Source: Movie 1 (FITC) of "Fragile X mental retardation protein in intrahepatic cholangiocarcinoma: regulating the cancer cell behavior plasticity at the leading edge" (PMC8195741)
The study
The authors examine the RNA-binding protein FMRP, whose functional absence causes Fragile X syndrome, in intrahepatic cholangiocarcinoma, a cancer of the bile ducts inside the liver. They use patient tissue and cultured human cancer cell lines to ask where FMRP is found and whether it has a role in cell migration and invasion.

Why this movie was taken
To follow FMRP in living cells. Human HuCCT cells were transiently transfected to overexpress human FMRP fused to GFP, placed on fibronectin-coated chambers, and imaged from 24 h after transfection by epifluorescence microscopy. Green is the FITC signal, reporting FMRP-GFP; brightness may differ between cells. This is a single-panel, fluorescence-only file; a companion file adds phase contrast, and a separate movie shows control cells expressing GFP alone. Images were taken every 10 min for 12 h (72 acquisitions stated; this file has 71 frames), played at 4 frames per second. Original magnification 20×; no scale bar or clock is visible in the frames provided.

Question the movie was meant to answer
How is FMRP-GFP distributed within living HuCCT cells, and does its distribution change over time as the cells behave freely?

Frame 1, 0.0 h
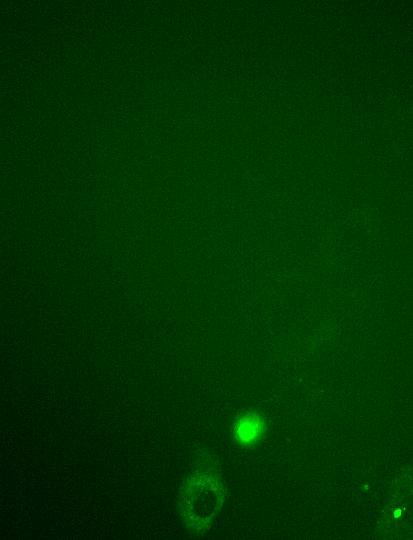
These are bile-duct cancer cells at the free margin of an epithelial sheet: the phase-contrast companion shows unlabelled neighbours on one side and bare substrate on the other. Such cells crawl on fibronectin by gripping it through integrins, pushing out actin-rich protrusions and pulling the rear along. FMRP is an RNA-binding protein that associates with polyribosomes and RNA granules and mostly restrains translation; in other cells it traffics through the nucleus (PMC11047961) but is mainly cytoplasmic. The experiment asks where FMRP-GFP sits in living cells and whether it relocates as they move, for instance into protrusions.

At the start, a spread, elongated cell holds FMRP-GFP throughout its cytoplasm and largely excludes it from the oval nucleus. The signal is finely grainy and strongest around the nucleus, where the cell is thick and probably rich in ribosomes, then fades into a broad extension that may be a protrusion or a trailing tail; only movement will tell. A neighbouring cell is compact, round and saturated with signal, so its interior cannot be read. It could be poorly attached, entering mitosis or dying, and rounding itself concentrates fluorescence. A third, dim cell at the field's edge carries one intense clump, possibly a large FMRP granule or an overexpression aggregate; a fainter bright body nearby lies over a neighbour, not in this cell.

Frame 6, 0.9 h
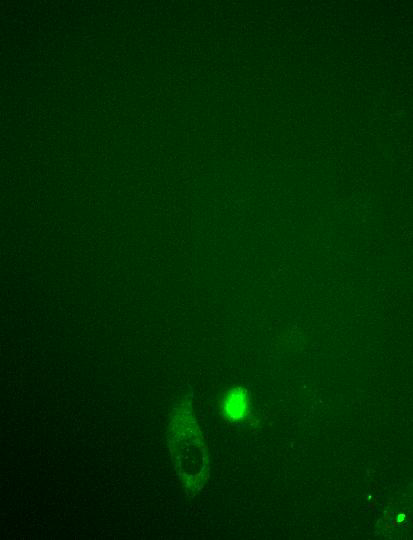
The spread cell is migrating, and FMRP-GFP travels with it into the advancing cytoplasm. The extension fading away from the nucleus at the start was its front, not a tail: it lengthened and filled with grainy signal, while the nucleus moved more than its own length in the same direction and the rear drew in behind. The likely mechanism is actin-driven protrusion on fibronectin with actomyosin pulling the nucleus and rear along. Signal ahead of the nucleus now rivals that around it. Ribosome- and RNA-bound FMRP could be carried there by cytoplasmic flow or microtubule transport, but a thickening front would also look brighter. The nucleus stays largely excluded; its few bright dots may lie above or below it.

The round cell is active rather than inert: it shifted the same way, briefly broadened, then became oval with a faint process trailing behind. It has not divided, and its changing shape makes completed death less likely. The edge cell's large clump persists, so it is a stable assembly.

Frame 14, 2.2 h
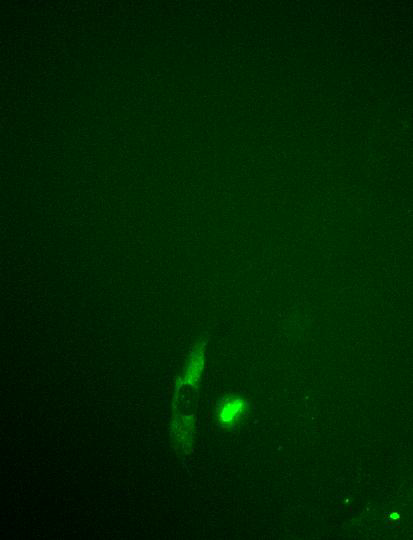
The migrating cell keeps crawling the same way along the sheet margin, still carrying FMRP-GFP in its cytoplasm and largely excluding it from the nucleus. The nucleus advances steadily while the rear lags, leaving it near mid-cell with granular cytoplasm on both sides. The front then extends after about 1.7 h and the rear draws in, leaving a thin trailing strand. In the phase-contrast companion this strand runs to an unlabelled cell that is rounding up behind it, so a neighbour as well as fibronectin may hold the rear. This fits actomyosin moving the nucleus and releasing the rear at different times.

Signal ahead of the nucleus now exceeds that behind it. FMRP may be accumulating there, but the cell has also narrowed, and thicker cytoplasm alone would look brighter.

The compact cell loses its faint process, becomes elongated and obliquely tilted, and drifts slightly backwards, so its earlier advance was not sustained; it has not divided. The edge cell keeps its large clump. The smaller bright body moves away from it, but phase contrast places that body over a neighbouring cell, so the separation reflects two cells shifting rather than granules moving within one cytoplasm.

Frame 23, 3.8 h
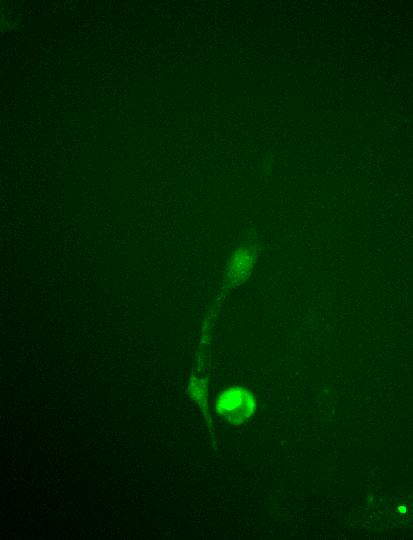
The migrating cell's front outruns its body. Protrusion continues while the rear stays anchored, so the cell stretches into a long, curved strand. The nucleus advances until about 3.1 h, then nearly stalls and becomes long and narrow, probably squeezed by tension between front and rear attachments. The tail thins without letting go, so traction at the front is probably not matched by rear detachment.

FMRP-GFP follows the cytoplasm, filling a swollen leading bulb by 3.4 h, thinning along the neck, and staying bright in the wedge behind the nucleus. From about 3.3 h a much fainter, thin process with a splayed tip reaches over bare substrate ahead of the bulb, so the foremost protrusion holds little FMRP-GFP. Because both thick regions are bright, the earlier hint of selective front enrichment weakens; cytoplasmic volume may explain it. The nucleus remains largely excluded.

From about 2.7 h the compact cell enlarges into a sphere, with an off-centre bright mass, a dim zone and a bright rim. Swelling, a large bleb or a vacuole could explain this, so degeneration is again possible; it has not divided. The edge cell's large clump persists. The smaller, blurred body beside it sits on a rounded structure of a neighbouring cell, probably above the focal plane.

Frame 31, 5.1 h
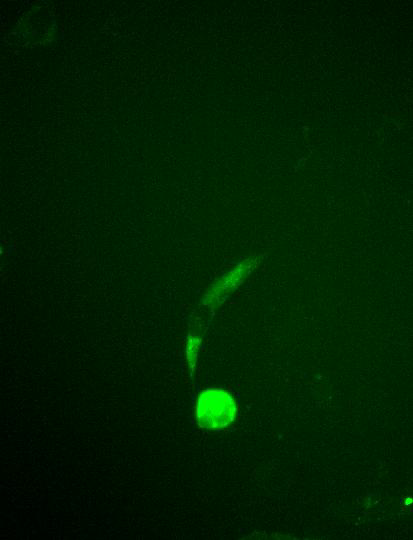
The migrating cell resolves its overstretch by pulling its rear toward a front that has stopped advancing. The long tail releases first, by 3.9 h. Instead of moving up at once, the nucleus slips back by about half its length and stays there until about 4.3 h, while the neck thins almost beyond detection. The thin process ahead of the bulb is gone by 4.6 h, so the front too probably lost grip. The nucleus recovers its lost ground by 4.6 h, then surges forward after 5.0 h. The neck refills from its front end, leaving a shorter, crescent-shaped cell. Probably actomyosin contraction pulled the nucleus once the rear gave way, its wider shape suggesting relief from squeezing.

The nucleus nearly fills the cell's width, dividing FMRP-GFP into front and rear pools. The rear pool brightens as that cytoplasm compacts, supporting volume over selective front targeting.

The compact cell's bright region spreads over most of its dim zone, leaving patches along one margin. A vacuole or bleb may have shrunk, or the cell rolled; steady degeneration looks less likely. The edge cell's large clump persists. A dim cell entering at the opposite corner shows signal around a dark centre, consistent with nuclear exclusion; in phase contrast it belongs to a second sheet closing the gap.

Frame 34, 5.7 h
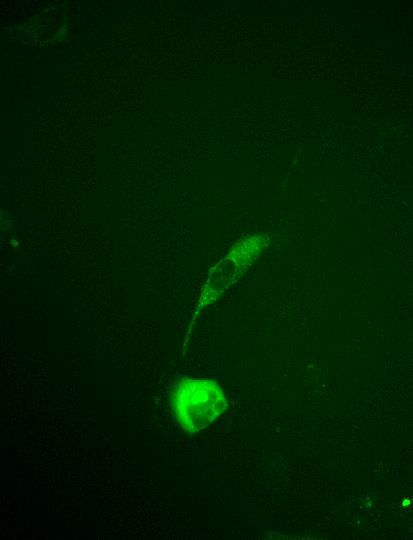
The migrating cell shifts from hauling its body forward to settling and spreading, because the nucleus catches up with a front that advances only about half as far. The nucleus makes another large step by 5.3 h, then slows by 5.7 h, becoming a broad oval. The tail tip slips forward mostly at first and then nearly holds while its shaft thins, so a rear attachment probably still resists as cytoplasm drains forward.

FMRP-GFP again encircles the nucleus, rejoining its front and rear pools. Its granules stand out both ahead of and behind the nucleus as the cell spreads, possibly because thinner cytoplasm or sharper focus resolves them; new granule assembly need not be involved.

The compact cell starts spreading after 5.3 h: a faint arc beside it at 5.5 h is the edge of a thin lamella over bare substrate, as the phase-contrast companion confirms, and by 5.7 h the body is broader and angular. This argues against death. Small round dim compartments suggest vacuoles, while the larger dim area could be its nucleus. The edge cell's clump persists.

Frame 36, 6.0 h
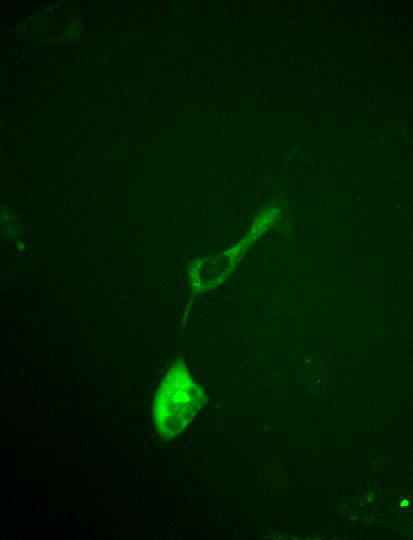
The migrating cell begins a new stretching cycle, so its settling at 5.7 h was only a brief pause. The front advances through both frames, drawing the broad forward cytoplasm into a rod and then a narrow neck, while a faint fan beside the tip is probably a thin lamella. The nucleus does not follow: it narrows at 5.8 h, then shifts sideways and broadens again by 6.0 h, suggesting that the tension squeezing it was transient. The tail thins and loses signal toward its tip as its cytoplasm probably drains into the body.

FMRP-GFP rings the nucleus and follows cytoplasm into the front. Several bright granules collect at the tail base, so the rear is not depleted of them.

The compact cell extends a pointed protrusion along the sheet margin toward the fading tail; in phase contrast an unlabelled cell lies beside both, and direct contact is unproven. As the compact cell flattens, its dim area resolves into several round compartments, favouring vacuoles over a single nucleus. Similar dark compartments appear in a bright cell of the GFP-alone control, so FMRP need not cause them. A compact bright mass persists among them, possibly an overexpression aggregate.

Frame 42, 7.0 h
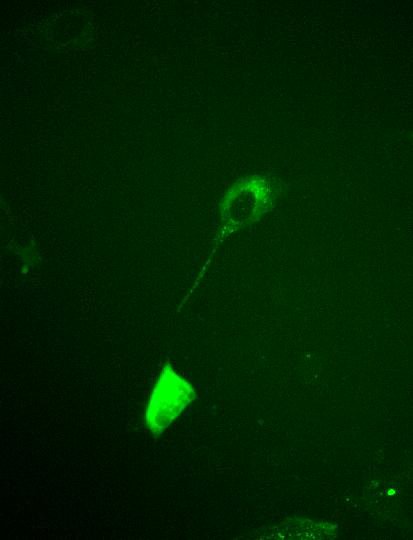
The migrating cell resolves its latest stretch by bringing the nucleus and cytoplasm up to a front that advances little. The nucleus moves in uneven steps, and the neck has refilled by 6.3 h. The tail tip pulls in slightly at first, then holds from about 6.3 h while the body moves on. Granular cytoplasm trails as a wedge behind the nucleus until 6.7 h, then mostly moves forward, leaving a compact body and a long, straight tail. That straightness suggests tension against a remaining attachment. In the phase-contrast companion the tail ends beside an unlabelled cell at the sheet margin, so a neighbour may hold it as well as fibronectin.

FMRP-GFP stays largely out of the nucleus and concentrates in the cytoplasm ahead of it, but granules also string along the thin tail, so FMRP is not confined to the front.

The compact cell narrows and brightens, and its round compartments become harder to see; they may have shrunk or been masked by thicker, saturated cytoplasm. The dark gap separating it from the tail is occupied by that same unlabelled cell, not empty. A spread cell entering at the edge shows many cytoplasmic granules, while the large-clump cell keeps its clump.

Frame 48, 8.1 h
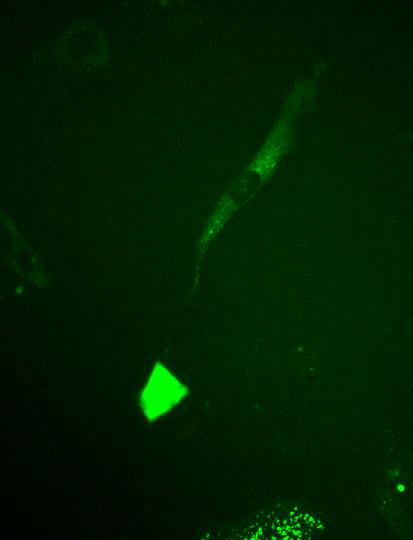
The granule-rich cell at the edge shifts FMRP-GFP from a diffuse cytoplasmic pool into granules. At 7.0 h it has small puncta in evenly labelled cytoplasm; from 7.4 h, puncta appear even in its smooth corner and enlarge through 8.1 h, while the dimmest cytoplasm there falls to about half its earlier signal. The clump in the neighbouring labelled cell stays equally sharp, so a general focus change is unlikely, though a local change in height remains possible. Condensation is the best reading. These may be stress-granule-like assemblies, in which FMRP is found in other mammalian cells (PMC4237350), perhaps promoted by overexpression; no marker here identifies them.

The migrating cell's labelled body stays compact until 7.7 h, then fills a long, broad protrusion by 8.1 h, while its nucleus barely advances and narrows. In phase contrast a thin lamella leads the way, and by 8.1 h the protrusion lies along the edge of the opposing sheet. Cytoplasm also refills the tail base, so FMRP-GFP lies on both sides of the nucleus and dims as the cell stretches, without comparable condensation.

The compact cell contracts into a uniformly saturated rhomboid. Its round compartments remain visible at 7.9 h, so their disappearance by 8.1 h may be masking. Brief thin processes beside it are probably filopodia or retraction fibres.

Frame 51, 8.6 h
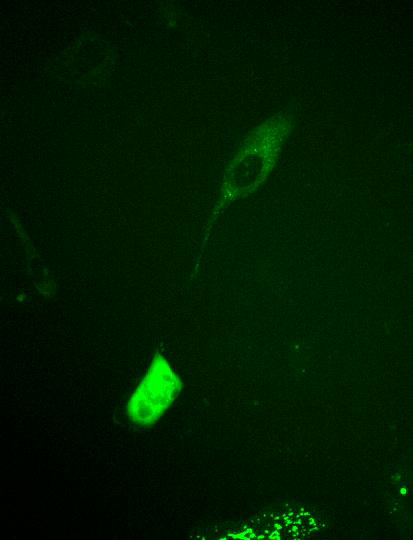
The migrating cell withdraws its newest protrusion as it meets the opposing sheet. FMRP-GFP pulls back from the front most between 8.1 and 8.2 h, while the nucleus moves little; by 8.4 h the nucleus has broadened as the rear wedge of cytoplasm moves forward around it. In the phase-contrast companion a short front region with little FMRP-GFP remains against the opposing cells, so the front shortens without disappearing. Contact inhibition of locomotion, in which cells stop moving in their former direction after collision (PMC5988567), is plausible; a failed adhesion is the alternative. The tail thins but still resists, its tip slipping only slightly. FMRP-GFP again rings the nucleus, following the cytoplasm.

In the granule-rich cell, puncta in its visible corner become fewer and larger by 8.6 h, which suggests coalescence. Larger, elongated and branched bodies also appear at the field edge, but the cell is moving into view, so these may be assemblies from deeper cytoplasm arriving rather than forming.

The compact cell elongates and its round compartments reappear, supporting masking at 8.1 h rather than loss. At its pointed end, a small ruffle or bleb enlarges at 8.4 h and shrinks by 8.6 h, while a faint arc at the opposite end is probably thin lamella.

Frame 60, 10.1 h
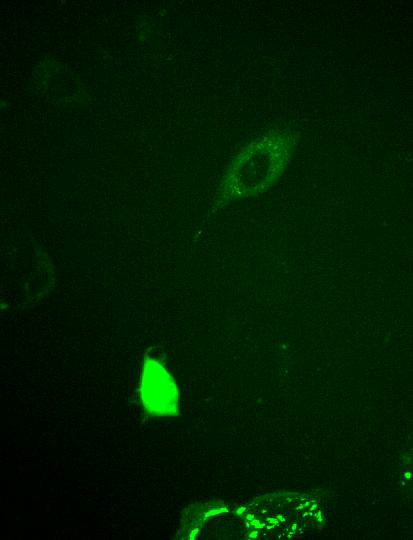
The migrating cell stalls as the gap ahead of it closes. Phase contrast shows its flank and front coming up against the opposing sheet, with a thin process probing the remaining space around 9.1–9.4 h and then thinning along the new junction. The nucleus advances only slightly and rounds up, while cytoplasm from the tail base flows in behind it. The labelled front reaches out until about 9.3 h, then slowly gives ground as the thinning tail shortens. Being hemmed in by neighbours probably limits a new protrusion. FMRP-GFP puncta flank the nucleus at both ends, again arguing against front-specific targeting.

As the granule-rich cell moves into view, its elongated bodies prove to curve around a large, round, dark area that phase contrast identifies as the nucleus. Puncta in the corner away from the nucleus keep roughly the same number and size, so coalescence there seems to have slowed. Diffuse FMRP-GFP is visible in the thin margin and beside the nucleus, so condensation is incomplete.

The compact cell swings upright and hides most of its compartments. Its fine processes come and go, and by 10.1 h a hollow loop forms at its pointed end, probably a membrane ruffle or bleb. A dim neighbour at the field edge changes from spindle-shaped to broad between 9.6 and 9.9 h.

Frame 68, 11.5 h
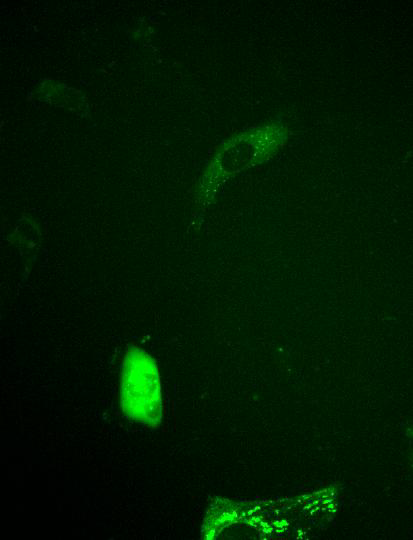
The migrating cell breaks from its forward crawl. Phase contrast shows it wedged between the two sheets, which now meet along it. Its front gives ground while, from 11.0 h, FMRP-GFP-rich cytoplasm refills the tail base and spreads toward the tip. The nucleus shifts mostly sideways, bowing the cell into a crescent. Probably front protrusion has weakened because neighbours block it and the polarity axis is turning, though full reversal is unproven. Puncta enter the refilled rear, and the nucleus stays dark, so FMRP again follows the cytoplasm.

The granule-rich cell's domed margin becomes slightly concave between two pointed corners, consistent with contraction between attachments. Granules at one corner align along the cell's length, probably following the stretched cytoskeleton. The smooth perinuclear bar becomes irregular clusters while diffuse FMRP-GFP around it brightens, most clearly as that side draws in. Assemblies may be partly dissolving, or contraction may be thickening the cytoplasm; either way coalescence is not simply progressive, and the assemblies persist.

The compact cell's loop collapses by 10.3 h, leaving small fragments at its tip. From 11.3 h it lengthens and dims, revealing interior compartments, probably because it flattens. The large-clump cell leaves the field with its clump intact at last sight.

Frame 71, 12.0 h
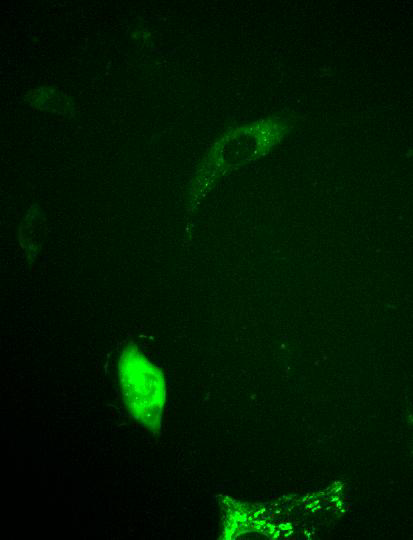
The migrating cell lengthens rearward instead of resuming its crawl. Its front holds roughly in place while the tail reaches back slightly, most clearly between 11.8 and 12.0 h, and the nucleus shifts only a little. Rear outgrowth favours weakened polarity, but the persistent front argues against full reversal. FMRP-GFP puncta line the lengthening rear and remain ahead of the dark nucleus, so the closing distribution is still cytoplasmic at both ends.

The granule-rich cell draws in the side beside its perinuclear clusters, while its opposite corner barely moves. Its free margin becomes more concave, probably through actomyosin tension between corner adhesions. The large assemblies persist, although crowding and contraction may account for the denser clusters.

The compact cell changes from a blunt block into a pointed spindle, with compartments still visible and fine processes or lamella edges around it. This shows active shape control rather than progressive degeneration.

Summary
HuCCT cells crawl on fibronectin by coordinating protrusion, nuclear movement and rear release, and FMRP-GFP largely follows their cytoplasm. The phase-contrast companion shows that the migrating cell worked along the free margin of a mostly unlabelled sheet. It advanced from 0 to 2.2 h. Its front then outran its anchored rear, drawing the cell into a strand by 3.8 h with a long, narrow nucleus. The nucleus slipped back as the tail released at 3.9 h, then surged forward around 5.1 h, probably through actomyosin contraction. Further stretching followed at about 6.0 and 8.1 h, but that last protrusion met an opposing sheet and had shortened by 8.6 h. The cell then stalled as the gap closed around it and, from 11.0 h, refilled its rear, consistent with weakened polarity. Its FMRP-GFP stayed diffuse and finely granular.

The compact cell was round at first, swelled by 3.8 h, spread by 6.0 h and ended as a spindle, so it was alive and did not divide. Another cell shifted FMRP-GFP from a diffuse pool into granules, mainly between 7.4 and 8.1 h; it then moved further into view with large assemblies around its nucleus.

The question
The movie answers this partly. FMRP-GFP is predominantly cytoplasmic, diffuse with puncta, and largely excluded from the nucleus, clearest in the migrating cell at 0.0, 6.0, 8.6 and 12.0 h. Its nuclear signal is roughly a tenth to a third of the surrounding cytoplasm's, whereas in a cell of the GFP-alone movie the nucleus is about twice as bright as the cytoplasm, so the exclusion comes with FMRP and not the tag. Its distribution does change: signal fills the leading bulb and the wedge behind the nucleus at 3.8 h, while the thin process ahead stays faint, and puncta occupy both ends at 12.0 h. That argues against exclusive targeting to the front, but without a volume marker modest enrichment cannot be excluded. Assembly state varies between cells, from fine puncta to a persistent clump to large perinuclear bodies. Few cells, overexpression, saturation and epifluorescence blur limit generalisation to endogenous FMRP.

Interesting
First, one cell's FMRP-GFP appears to condense: puncta enlarge as diffuse signal dims (mainly 7.4–8.1 h), while a clump in another cell stays equally sharp, which argues against a general focus change. This could be stress-granule-like assembly or overexpression aggregation. The GFP-alone movie also contains a cell with bright irregular clumps, so clumps by themselves are not proof of FMRP granules. I am fairly sure of the change, but not of its identity. G3BP1 and poly(A) RNA staining, cycloheximide, photobleaching recovery and endogenously tagged FMRP would test it.

Second, assembly does not simply track brightness: the compact, brightest cell looks mainly diffuse, while a dimmer one keeps a stable clump. Cell stress or RNA supply might matter more than dose. Confidence is low, because saturation and thickness can hide granules. Confocal imaging across measured expression levels, with RNA-binding mutants, would test it.

Third, the migrating cell's nucleus lags, narrows, slips back, then surges, suggesting that rear release and nuclear movement limit migration, and its final stall coincides with meeting the opposing sheet, suggesting contact inhibition. I am confident of the movement and the collision, less of the mechanisms, and no link to FMRP is shown. Nuclear, paxillin and myosin reporters, ROCK or myosin inhibition, a wider gap, and FMRP knockdown with rescue would test these.

